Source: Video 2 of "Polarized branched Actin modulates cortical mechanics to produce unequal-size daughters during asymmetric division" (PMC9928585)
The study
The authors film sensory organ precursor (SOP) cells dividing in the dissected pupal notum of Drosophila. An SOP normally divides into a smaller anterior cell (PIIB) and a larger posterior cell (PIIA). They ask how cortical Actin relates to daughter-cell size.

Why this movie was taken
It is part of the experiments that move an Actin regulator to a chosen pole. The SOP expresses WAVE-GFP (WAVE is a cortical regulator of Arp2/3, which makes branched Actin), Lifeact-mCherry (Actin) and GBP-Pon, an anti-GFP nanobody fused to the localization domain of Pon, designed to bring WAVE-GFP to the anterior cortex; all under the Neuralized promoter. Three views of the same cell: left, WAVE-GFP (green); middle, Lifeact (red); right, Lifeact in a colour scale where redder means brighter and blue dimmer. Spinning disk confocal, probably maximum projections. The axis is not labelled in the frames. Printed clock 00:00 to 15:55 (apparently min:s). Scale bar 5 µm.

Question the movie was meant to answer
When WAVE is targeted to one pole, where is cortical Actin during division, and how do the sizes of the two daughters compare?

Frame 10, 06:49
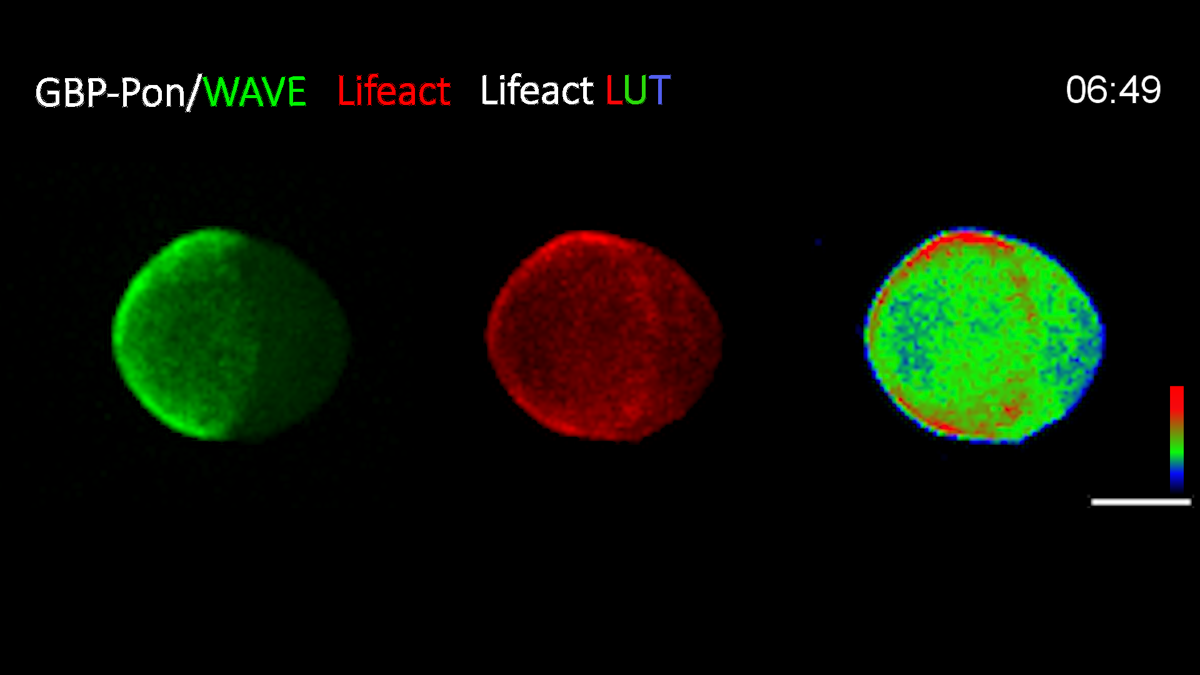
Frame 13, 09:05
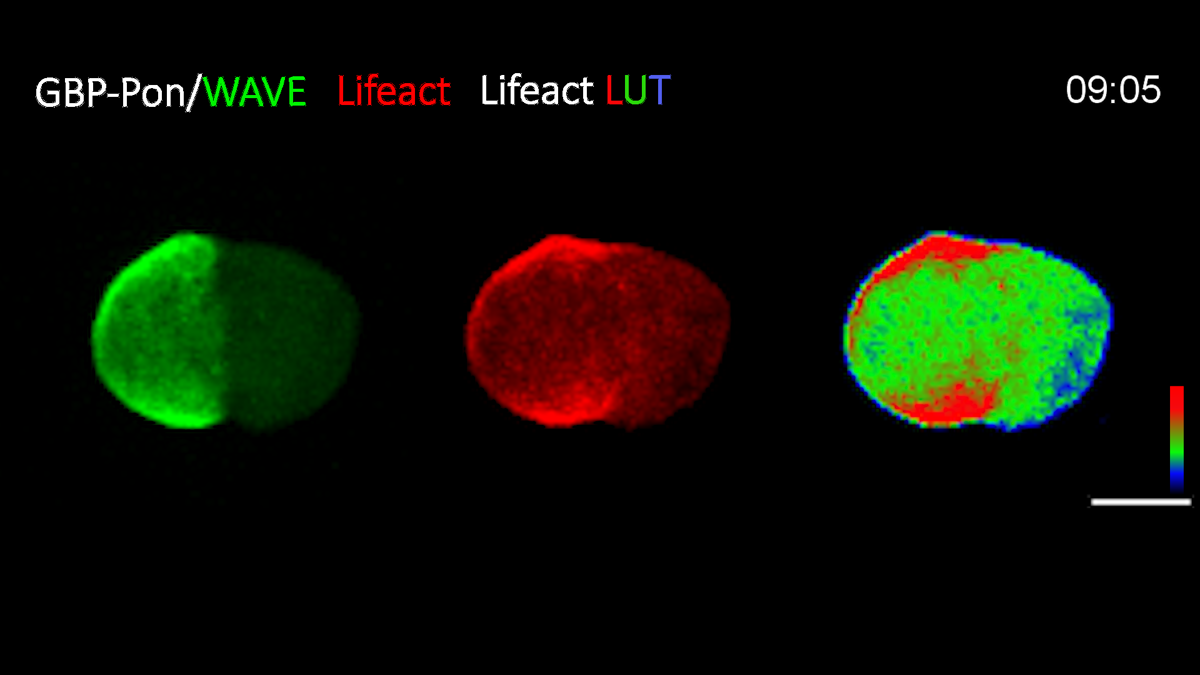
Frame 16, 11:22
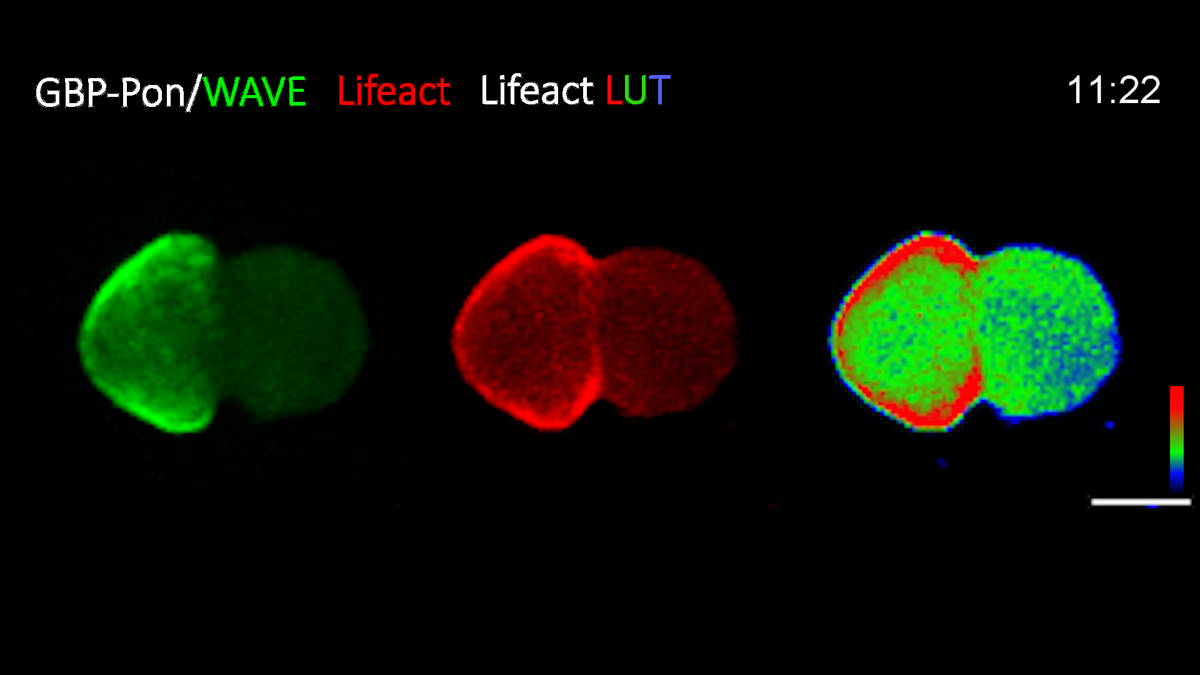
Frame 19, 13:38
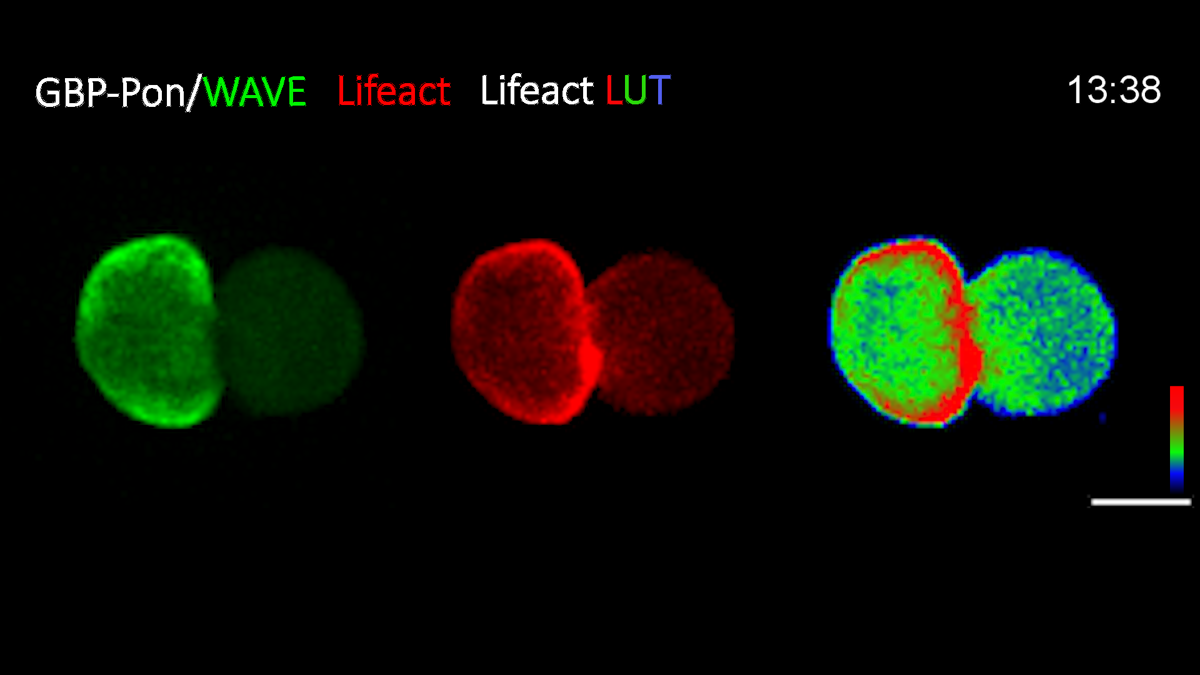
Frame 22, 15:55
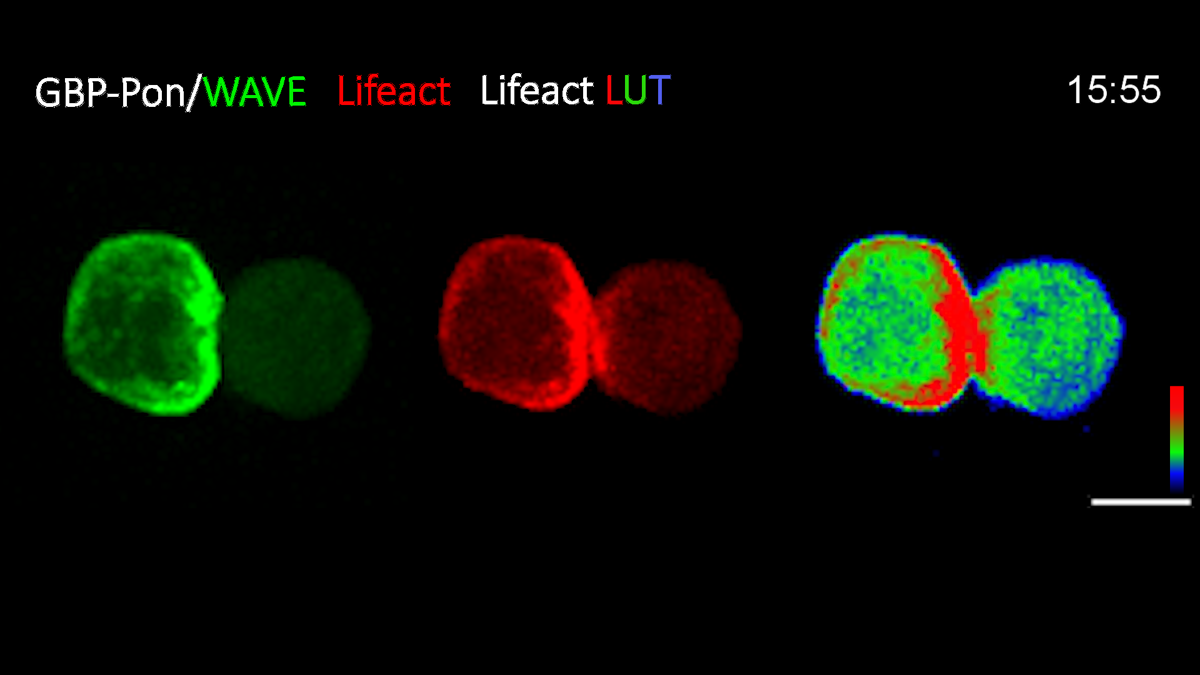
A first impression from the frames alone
The Actin-rich daughter ends up larger, by about 1.3-1.4 times in estimated volume. Seen: the WAVE daughter is about 7.2 x 9.8 µm against 7.4 x 8.5 at 13:38, and 8 x 9.2 against 7.6 x 8 at 15:55. Inference: if each daughter is symmetric about the division axis, the volumes are about 360 and 280, then 355 and 255 µm3. Their sums, about 610-640 µm3, are close to the round mother (about 10.7 µm across, about 630 µm3), so tilt probably does not create the difference. If the WAVE pole is anterior, the normal asymmetry is reversed. A purely contractile view of dense cortex would predict a smaller Actin-rich side; an Actin network that resists bending or shrinkage would allow this result.

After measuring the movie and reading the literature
Actin-rich daughter ends larger, as paper states
When WAVE, a protein that promotes branched Actin, is pulled to the front of a dividing fly sensory-organ cell, the front daughter, normally the smaller one, ends up larger; this one filmed cell shows it, and the paper itself reports and plots it for many cells.

A sensory organ precursor normally gives a small anterior PIIB and a larger posterior PIIA. Here WAVE-GFP is tethered by GBP-Pon to one pole, and the reader saw the Actin-rich daughter end larger, by about 1.3-1.4 times in estimated volume. Two things cannot be tested in the pixels: true 3D volume and the body axis, which the frames do not label.

In this one cell the WAVE daughter is larger at all three time points with a clear furrow, in every view and threshold. At 15:55 Lifeact gives 60 against 47 µm2, and estimated volumes of 363 and 252 µm3 (1.44); at 13:38 the volume ratio is 1.34. The brighter daughter could look larger merely by being brighter, so I outlined each at half of its own intensity: the area ratio stayed at 1.27-1.30. The authors' outline gives 1.43. One point counts against the reader: the summed volume falls by 12-15% between 11:22 and 15:55, so it cannot by itself rule out tilt.

Three other movies, one cell each, end as expected. In the control the Actin-rich posterior daughter is larger (anterior/posterior area 0.52-0.60). With late-anaphase WAVE recruitment the anterior daughter is first the smaller (0.84-0.94) and finishes the larger (1.28-1.34). With posterior Arpin the sizes end near equal, although one threshold gave 0.83-0.84 midway. There the anterior daughter holds more total Lifeact, yet polar Lifeact is nearly even, so the relation is with polar Actin at most.

The paper reports this as its headline. The text says the anterior daughter becomes larger and cites this video. Fig. 3a prints the cell; Fig. 3c plots 21 cells with a posterior/anterior area near 0.78, that is about 1.28 the other way, against about 1.4 in controls and 1.27 with untargeted WAVE. Projected area is validated as a volume proxy. Fig. 6b and Extended Data Fig. 9h plot the same genotype against Actin asymmetry. The reader's contrast with contractility is tested too: anterior Myosin gives a smaller anterior daughter.

What stays open is mechanical. Bending rigidity comes from a fitted model with assumed linear dependence on Actin, and alternative fits are shown. A related C. elegans study proposes polymerization-driven expansion. The movie separates none of these.

Verdict: real, correctly read, and fully reported. It is what the video was published to show, so novelty and interest are low.

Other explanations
1) Tilt or projection. For: the volume sum falls 12-15%. Against: many cells inverted in Fig 3c; projected area tracks volume, R2 0.98. About 3%.
2) Brightness-dependent outline. Contributes to fixed-threshold GFP values, but per-daughter half-maximum outlines still give 1.27-1.30. About 1% as the main cause.
3) WAVE pole is posterior. The frames carry no axis label, so untestable from pixels; against it, text and legend call it anterior. About 1%.
4) WAVE overexpression alone. Against: WAVE-GFP alone stays near 1.27 posterior/anterior. Under 1%.
5) Spindle displacement. Against: microtubule removal leaves pole size ratio unchanged in otherwise normal SOPs (ED Fig 8i), and late-anaphase WAVE still inverts. Not measured in this cell. Few percent.
6) Same inversion, different mechanics: polymerization-driven expansion as proposed in C. elegans, or changed tension. Not separable here; about 0.45-0.5 jointly, the complement of bending rigidity.

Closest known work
PMC9928585 (opened; source): same cell, same claim, same direction; reports area ratios for this genotype, where this report adds only a one-cell estimated volume ratio. PMC8885824 (opened, passages): C. elegans Q neuroblast; WAVE/Arp2/3-rich anterior daughter is larger and loss of wve-1 lowers the ratio from 2.7 to 1.2; same principle, different organism, proposed cause is expansion force. PMC10331462 (opened, passages): fly neuroblast SCAR/Arp2/3, cites the source for size control. PMC5680339 (not opened, abstract only): Myosin flows and size asymmetry in fly neuroblasts. Left as new: nothing biological.

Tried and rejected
Neck search on round cells cut at the edge of its window; those left/right ratios were discarded. Frame 13 (furrow barely formed) gives area 1.04-1.32 and was not used for the final ratio. The reader's argument that the volume sum excludes tilt was rejected as too strong, because the sum drifts 12-15%. My earlier statement that Video 3 is simply near equal was narrowed, because one threshold gave 0.83-0.84. A brightness-only account was tested by per-daughter half-maximum outlines and failed. Scale bars for Videos 1, 3 and 4 were approximate, so only ratios are used from them.

